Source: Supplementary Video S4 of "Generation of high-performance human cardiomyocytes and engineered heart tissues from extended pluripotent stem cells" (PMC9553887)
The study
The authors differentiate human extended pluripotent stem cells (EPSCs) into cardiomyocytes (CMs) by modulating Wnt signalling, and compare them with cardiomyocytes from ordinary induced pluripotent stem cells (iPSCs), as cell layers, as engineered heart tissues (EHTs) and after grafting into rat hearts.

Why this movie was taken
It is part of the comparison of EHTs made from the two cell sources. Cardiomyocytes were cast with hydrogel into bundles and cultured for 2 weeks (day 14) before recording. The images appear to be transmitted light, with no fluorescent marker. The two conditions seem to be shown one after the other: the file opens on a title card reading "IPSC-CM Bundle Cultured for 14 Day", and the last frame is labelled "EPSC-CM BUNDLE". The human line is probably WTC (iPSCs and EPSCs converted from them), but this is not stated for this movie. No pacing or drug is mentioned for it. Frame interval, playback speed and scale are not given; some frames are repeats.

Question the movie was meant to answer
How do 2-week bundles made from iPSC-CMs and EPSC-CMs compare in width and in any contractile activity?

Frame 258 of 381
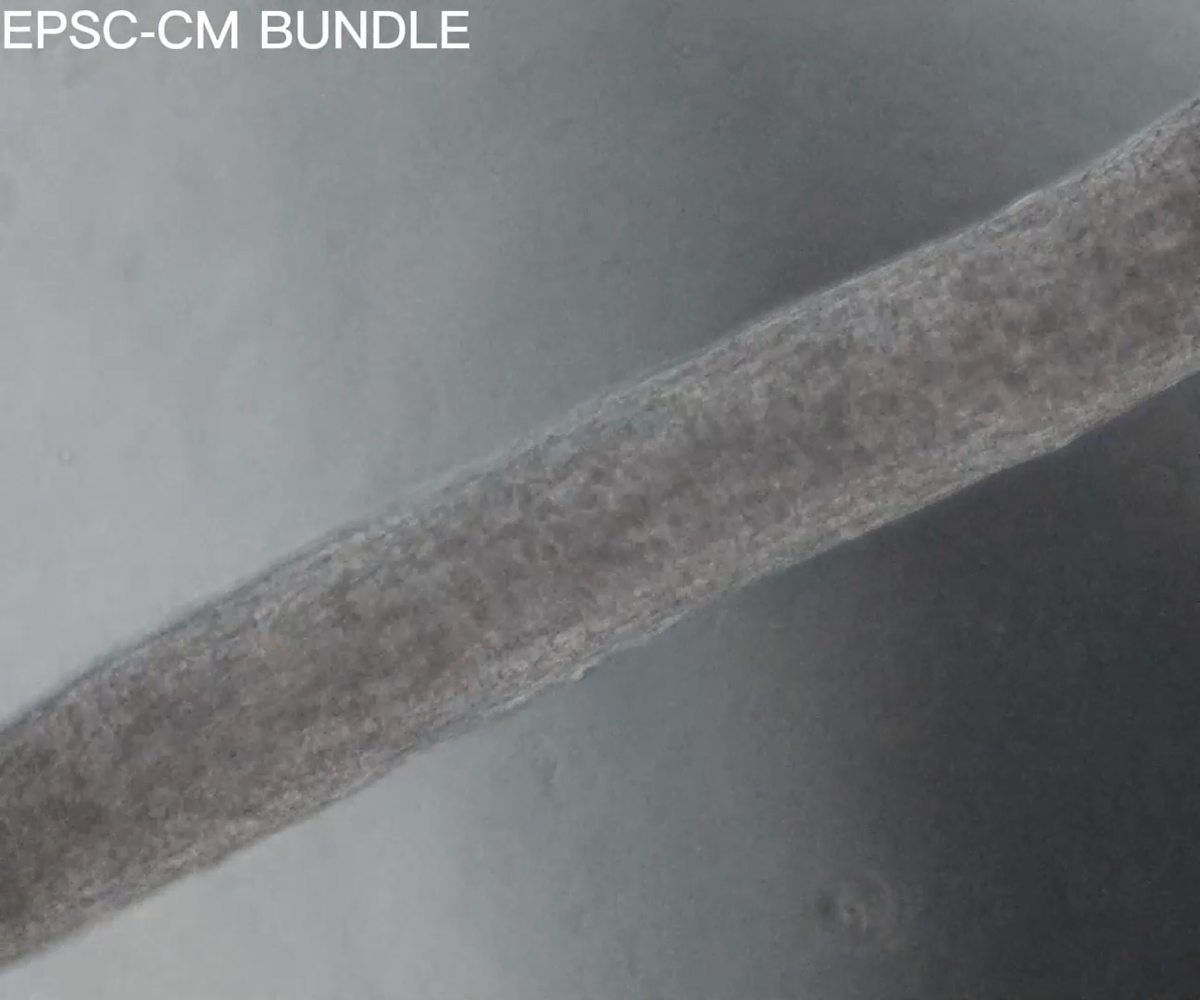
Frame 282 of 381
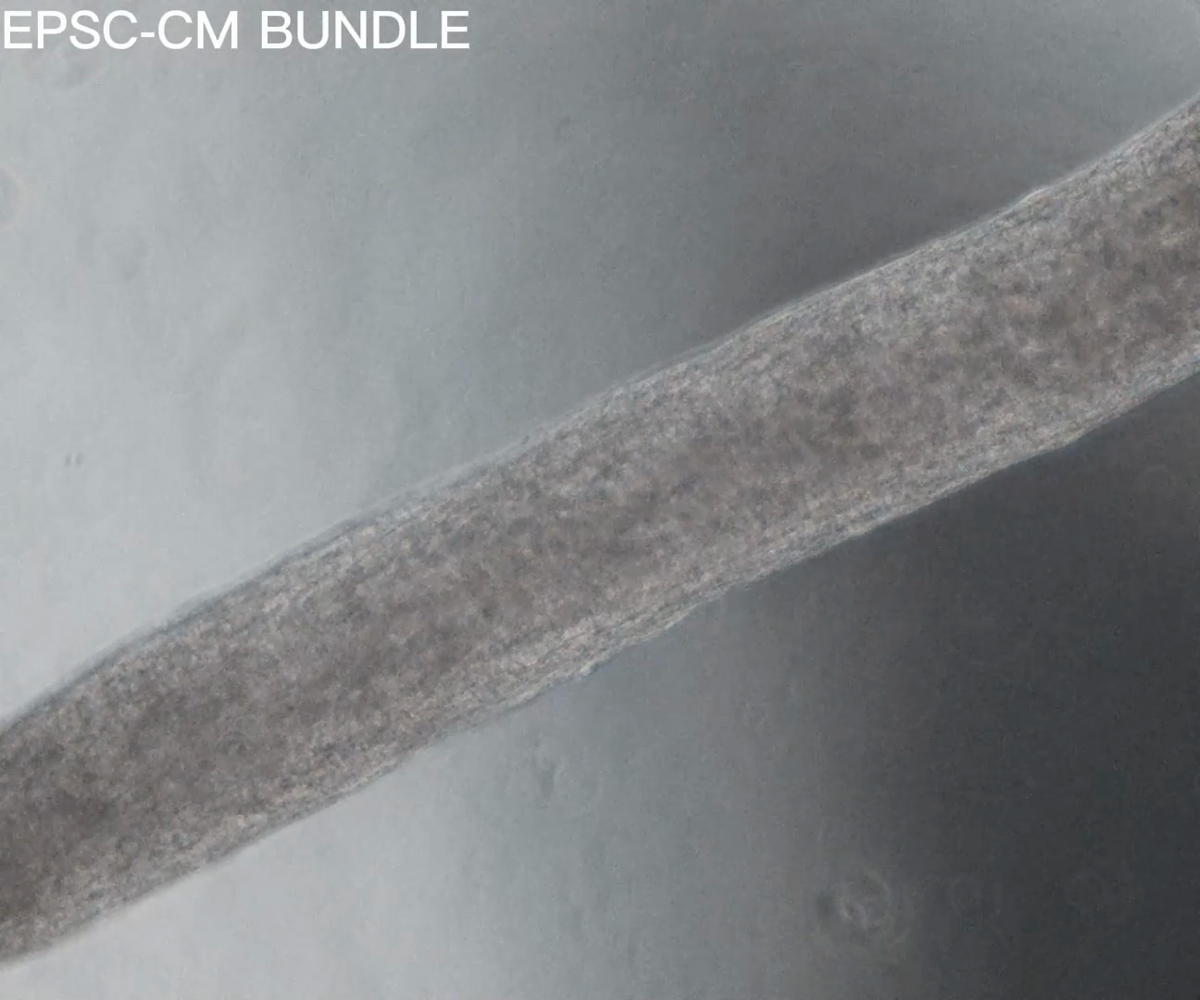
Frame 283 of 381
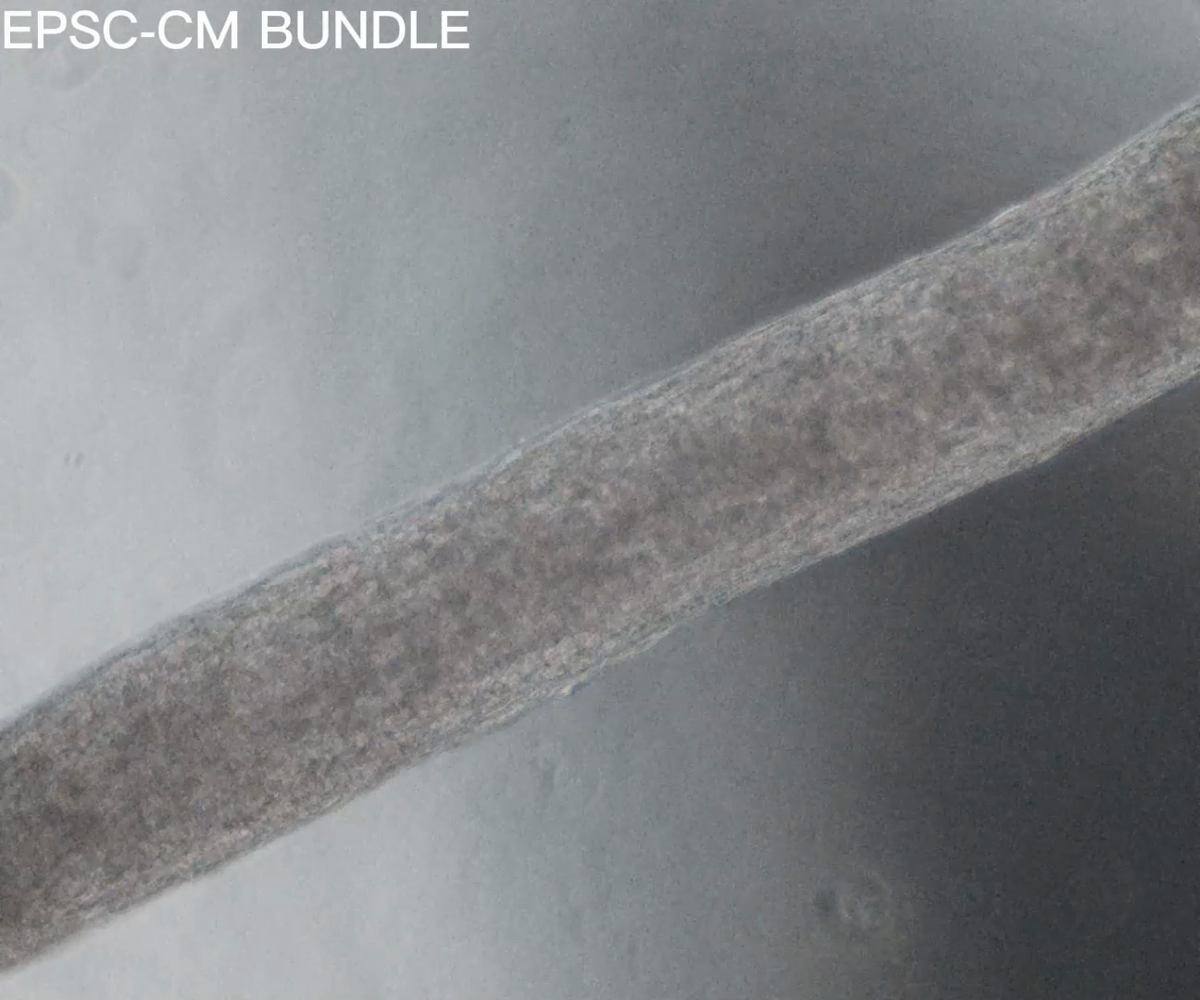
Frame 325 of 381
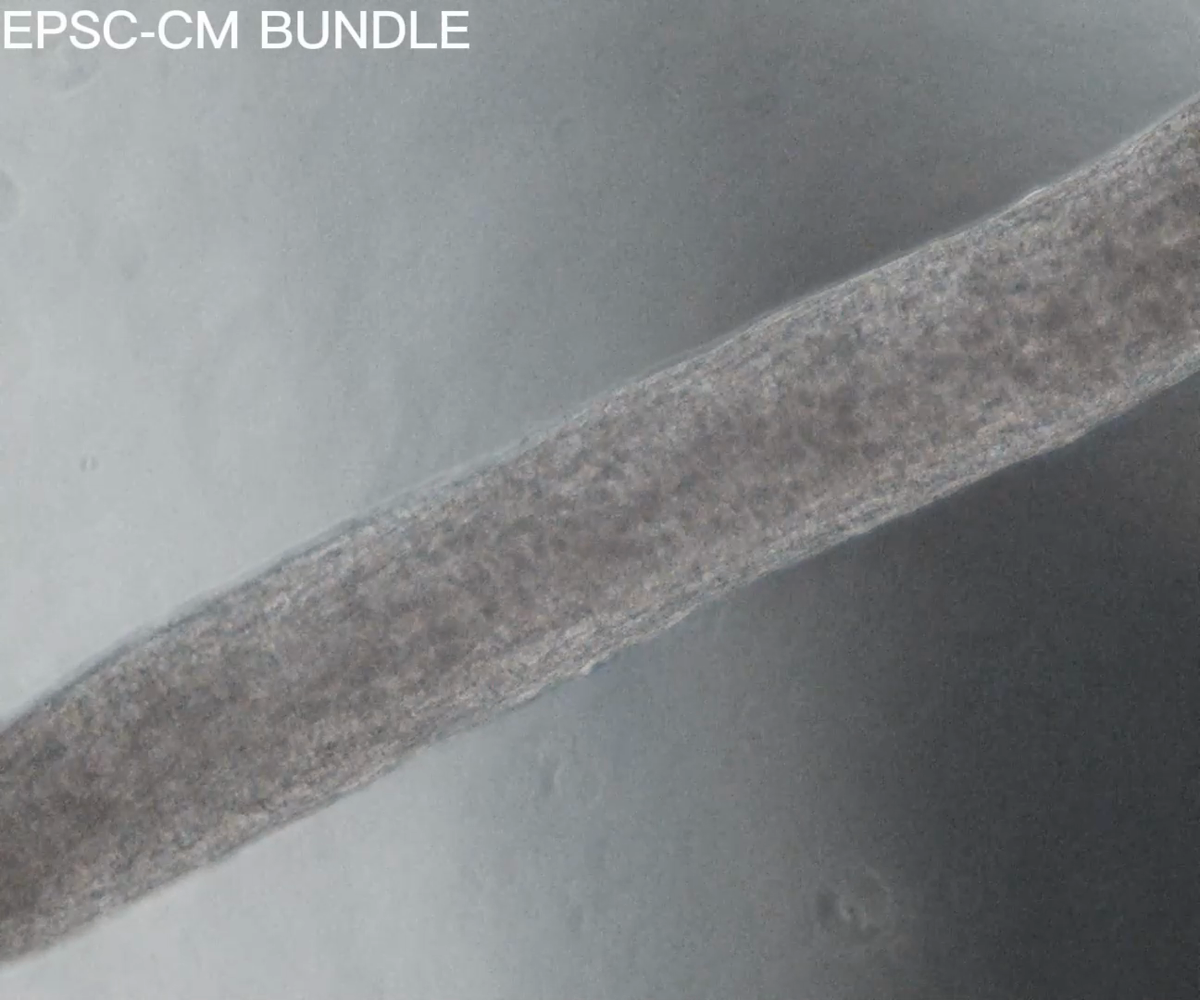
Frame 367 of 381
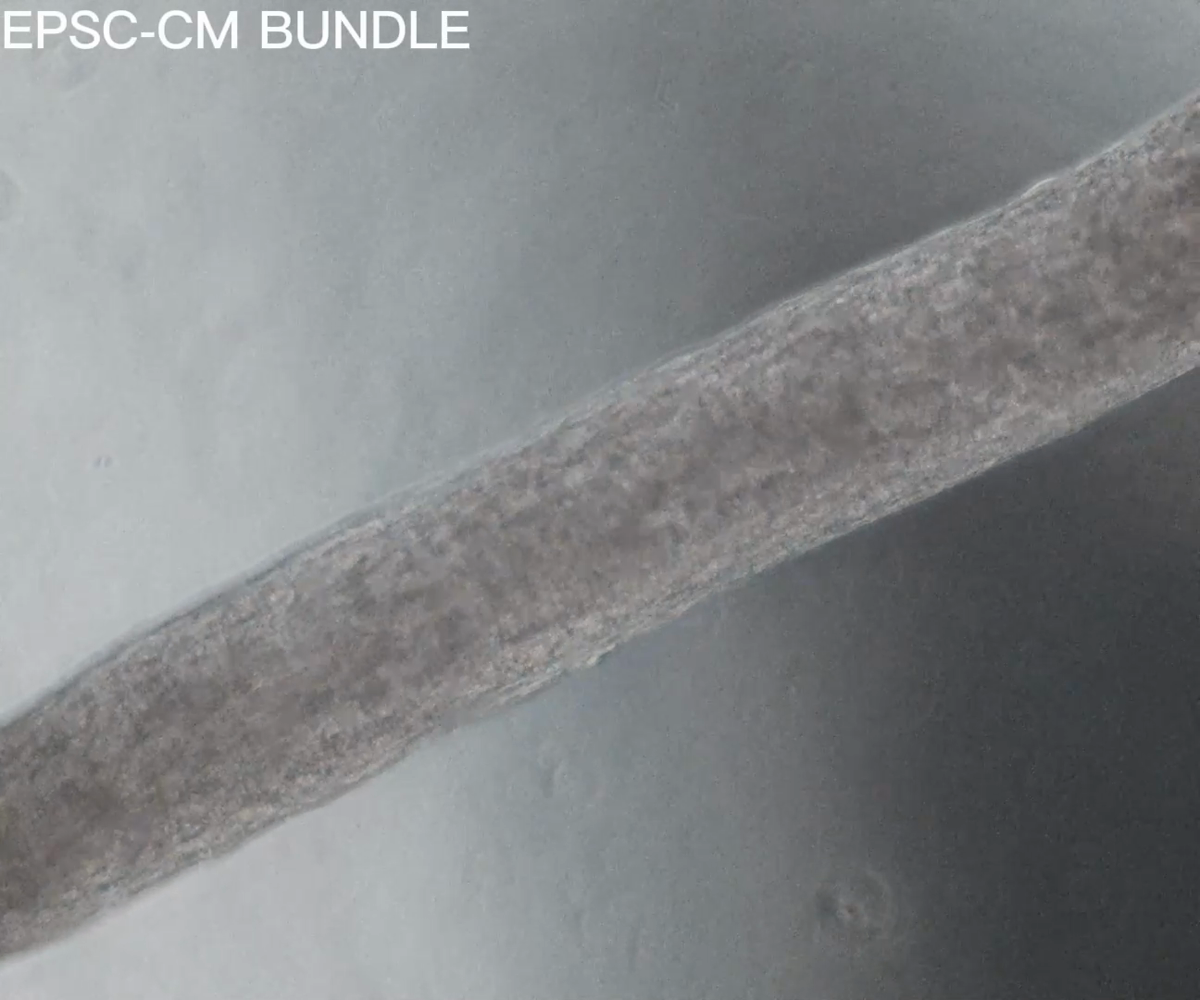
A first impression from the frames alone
The EPSC-CM segment regains its length while still displaced, so translation and shortening are out of phase. In each beat followed past onset, the segment is pulled away from the notch end, shortens by about four percent, crosses rest, and reaches about a sixth of the cord's width the other way. By then it is only a few tenths of a percent short. A uniform cord between equal anchors would not be expected to do this. I infer that tissue toward the tuft end pulls first and tissue beyond the notch end holds tension longest, through conduction delay, uneven calcium clearance or unequal anchor stiffness. The pattern repeats and the medium should damp ringing, so passive overshoot is less likely.

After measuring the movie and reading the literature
Heart-muscle cord shortens in sequence, not all together
In five of five tracked beats, the visible piece of one lab-grown human heart-muscle cord was pulled towards one end, shortened, and was then carried past rest towards the other end after most of its length had returned, with one side of the piece shortening and recovering before the other.

What cannot be tested comes first: the bundle's ends, voltage and calcium are not recorded, and frame rate and scale are not given. The motion is measured; its cause is inferred.

In one EPSC-CM cord, five beats were tracked. In the 4 of 4 beats sampled at the right instant, the segment is first pulled 7-15 px to the lower left, almost rigidly and stretched by about 0.2 %. It then shortens by 3.5-3.9 %, crosses rest and reaches about +35 px the other way with only 0.2-0.6 % shortening left. It creeps back over about ten frames, ending about 0.3 % longer than rest (5/5). The first reader's observation is right, except that the swing is an eighth of the cord width. The phase shift is clear at the positive peak; at the trough the cord is already 3.0-3.6 % short in 3 of 5 beats.

Within the view, the lower-left third shortens first and recovers first in 5/5 beats. At frames 259 and 283 it has shortened about 2 % while the upper-right third is near zero, in both halves of the cord. Debris stays still, so the stage is not moving.

Uniform synchronous contraction with unequal anchors gives a one-way displacement tied to strain and is contradicted. A rival I first left out, synchronous activation with slower twitches toward the notch end, does give a two-way swing. It does not give the initial stretch, which favours a delay, though the measured stretch is smaller than the travelling models predict. Equal swings and a recovery lag larger than the onset lag favour an added gradient in relaxation. My commitment is both together, about 55 %. Slow conduction in the paper's patches (about 2.5 cm/s) makes a delay plausible, but bundles were not mapped.

The two-way swing is not special to EPSC cells: the one iPSC bundle swings about -10 then +7 px in 3 of 3 beats. Its lower-left third hardly shortens, so the internal order is not seen there (0 of 3). One bundle of each kind cannot separate cell type from position along the cord.

The paper uses the video for width and a single-trace beating score; it reports no direction or strain. The nearest paper opened, PMC8828044, shows an end-to-end calcium wave in human strips and expects a contractile wave, but measured only posts. What remains is an example seen inside the tissue: a new case of a known kind, with a caution that sliding may pass for shortening in motion-based scores.

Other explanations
1. Same activation time everywhere, twitch slower toward the notch end (about 20 %). For: it gives a two-way swing, a similar strain-velocity correlation (-0.5 to -0.9), and sometimes earlier lower-left shortening without any delay. Against: it gives no initial stretch, seen in 4/4 beats, and usually a smaller first swing. My first test omitted this rival.
2. Unequal anchors with synchronous uniform contraction (about 3 %). Gives one-way displacement proportional to strain; contradicted.
3. Loose mount moving the cord (about 5 %, as a contributor). It could add translation, but not one third shortening before another. Stage or camera motion is excluded by still debris.
4. Passive overshoot (about 1 %). The return is slow, over about 10 frames, with stretch and no oscillation.
5. Tracking or focus artefact (about 1 %). The order appears in both halves of the cord and in well-matched frames (0.84-0.87 at 259 and 283).

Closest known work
Nearest: PMC8828044 (opened, passages). Human EHTs paced from one end carry a calcium wave (about 50 ms over 8 mm); the authors say it should translate into a contractile wave, recorded only the posts (which moved together), and expect some dyssynchrony in spontaneous beating. What is left as new here: order of shortening and reversing displacement seen inside one anchored bundle, with no pacing mentioned.
PMC10965069 (opened, passages): subdomain strains in microbundles peak at different frames. Same regional asynchrony; the passages read do not describe reversing displacement.
PMC13492994 (opened, passages): strain-asynchrony metrics in microbundles. Same kind.
PMC7511828 (opened, passages): contraction and relaxation waves from the paced site in hiPSC-CM sheets; passive stretch suggested. Same principle in 2-D.
PMC10716988 (opened, passages): early shortening then rebound stretch in early-activated ventricular wall. Same mechanics in the heart.

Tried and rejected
Small tiles with one reference gave outliers in fast frames; replaced by larger tiles and pre-shortened references. Repeating the order test in each half of the cord kept the result. Claim that only travelling activation gives a two-way swing: withdrawn after a check, because graded twitch durations also do. Claim that strain is near zero at both extremes: withdrawn, true only at the positive peak; in the model it also depends on position. Claim that the iPSC bundle shows the same internal order: withdrawn; its lower-left third stays near zero or stretched while the middle and upper-right thirds shorten 0.2-0.7 %. Wave speed from the strain-velocity slope (1159 and 3522 px/frame) is not used as conduction speed.

